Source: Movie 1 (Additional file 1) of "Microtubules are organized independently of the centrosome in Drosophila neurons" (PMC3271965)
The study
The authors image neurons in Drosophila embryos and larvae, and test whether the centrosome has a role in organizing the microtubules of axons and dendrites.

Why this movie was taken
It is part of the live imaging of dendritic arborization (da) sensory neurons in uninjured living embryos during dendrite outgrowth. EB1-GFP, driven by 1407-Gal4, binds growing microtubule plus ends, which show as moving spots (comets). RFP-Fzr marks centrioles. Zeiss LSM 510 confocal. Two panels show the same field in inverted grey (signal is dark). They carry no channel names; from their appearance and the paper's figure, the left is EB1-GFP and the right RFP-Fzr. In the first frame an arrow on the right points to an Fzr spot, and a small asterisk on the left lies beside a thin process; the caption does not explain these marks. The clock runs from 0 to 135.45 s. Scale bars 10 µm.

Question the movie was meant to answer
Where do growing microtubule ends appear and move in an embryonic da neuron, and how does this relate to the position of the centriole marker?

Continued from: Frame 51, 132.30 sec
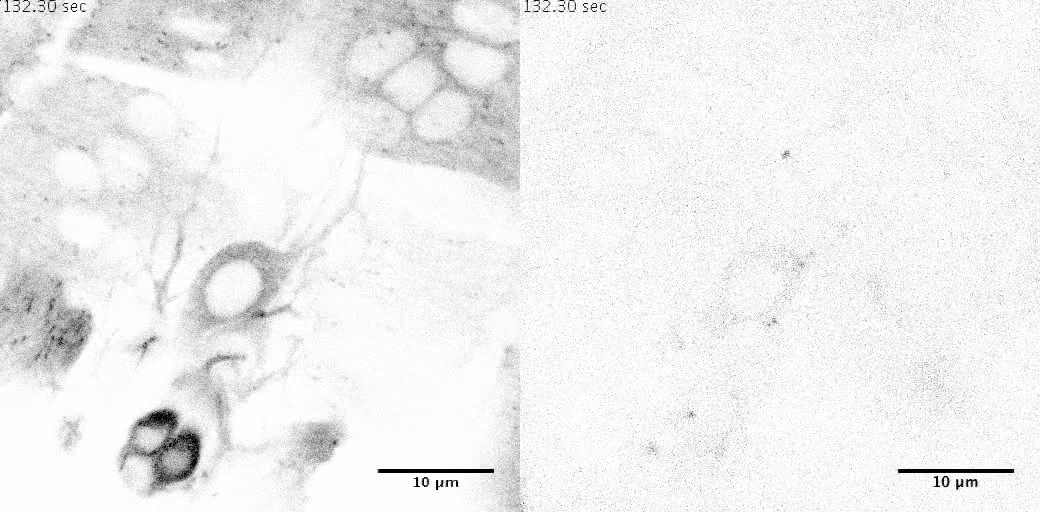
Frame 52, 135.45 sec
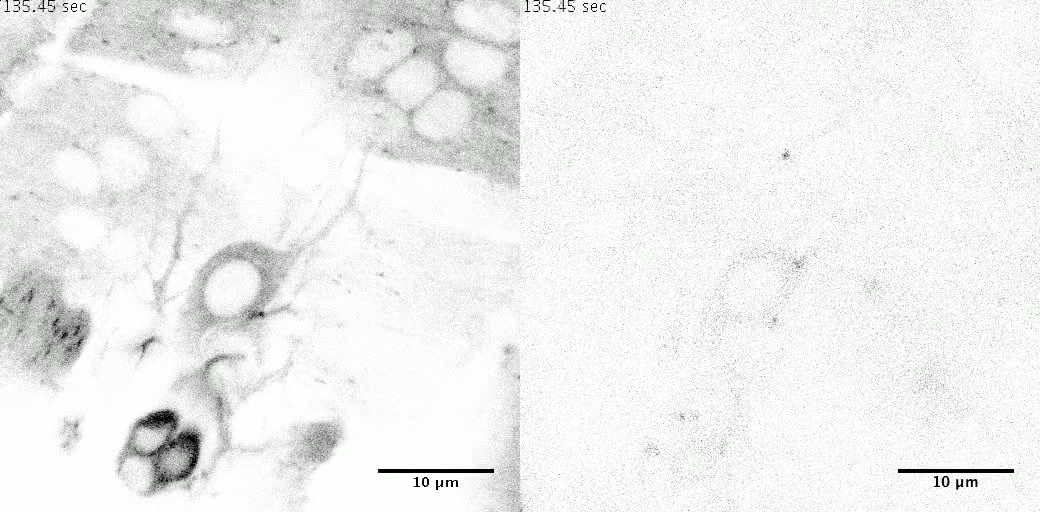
The neuron ends the movie at rest, with microtubule growth visible mainly in the neighbouring cell. There, EB1-GFP comets change pattern again within 3 s while the body wall hardly moves. They look fewer and bolder, and several gather near the edge facing the neuron. They share a rough slant but do not radiate from a point, so plus ends probably still grow from dispersed sites. A small focus change could explain the bolder look.

The neuron's branches and nucleus hold their shape. A dense EB1-GFP spot at the cell body's lower edge, beside a thin process, stays put, so it is unlikely to be one growing tip. The presumed centriole's RFP-Fzr signal is clear again beside the dendrite base, confirming that its weakness was flicker.

Over 135 s, the marked dendritic comet and probably a second one in a side branch grew toward the cell body, not outward from the centriole. That fits growth independent of the centrosome. But dense EB1-GFP first hid the soma, then the signal faded by about two thirds, and these images alone cannot exclude nucleation there.

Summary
This embryonic da neuron supports its dendrites with dynamic microtubules, whose growing plus ends recruit EB1-GFP. From 0 to 22.05 s, one marked comet moves about 2.4 µm down a dendrite toward the cell body at a steady 0.11 µm/s. It is last seen at a branch point, about 6-7 µm short of the dendrite base. A second, unmarked comet probably moves toward the same branch point along a thin side branch (9.45-15.75 s, about 0.7 µm). Their direction implies minus ends farther out. No later comet can be followed securely in this neuron, partly because EB1-GFP in its soma and dendrites fades by about two thirds, probably by bleaching.

The presumed centriole, marked by RFP-Fzr, stays between nucleus and dendrite base throughout, despite flickering signal. The neuron's branches show no clear outgrowth. The embryo jerks by 0.5-2 µm at about 25, 41, 63, 91-94 and 113 s and returns by the next frame or two. Each jerk displaces only the part of the frame being scanned at that moment, whatever the tissue, so apparent bending and shearing are mainly scan distortions. In a neighbouring cell, comets keep growing without a common focus, most of the trackable ones in one direction.

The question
The movie answers partly. In the neuron, both comets appear in dendrites, away from the presumed centriole, and move toward the cell body (0-22.05 s and 9.45-15.75 s). The RFP-Fzr spot remains beside the dendrite base (0, 28.35, 63.00, 94.50 and 135.45 s), and no comets are seen radiating from it. This fits plus-end growth independent of the centrosome.

It does not establish where microtubules nucleate: either comet could be a regrowing older microtubule, dense EB1-GFP hides the soma early, and one plane misses depth. Nor do two comets set the polarity, since other work finds only 40-50% minus-end-out growth in outgrowing embryonic da dendrites (PMC3570434). Testing centrosomal function needs centriole loss or ablation.

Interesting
1. The neighbouring cell's comets lack a focus, yet between 44 and 113 s most that can be followed run one way along a shared slant at about 0.1-0.15 µm/s. Its microtubules may start at dispersed sites within an aligned, polarized array, as in muscle. Confidence is moderate for the direction, low for cell identity. Test with a muscle marker, faster imaging and γ-tubulin depletion.

2. Both dendritic comets are last seen at or near one branch point. Growth may often stop or be redirected there, or the tips may leave focus. In other work, nucleation sites concentrate at dendrite branch points in Drosophila (PMC7067398), so this junction could also be a place where microtubules start. Confidence is low. Test with many comets and γ-tubulin imaged at the same junction.

3. Dense EB1-GFP persists at the soma's lower edge, about 1 µm from the second Fzr spot, and in a bar near the neighbour. These may be microtubule bundles with EB1 on their lattice, or thin processes crossing the plane. Confidence is low. Test with a tubulin marker, z-stacks and FRAP.

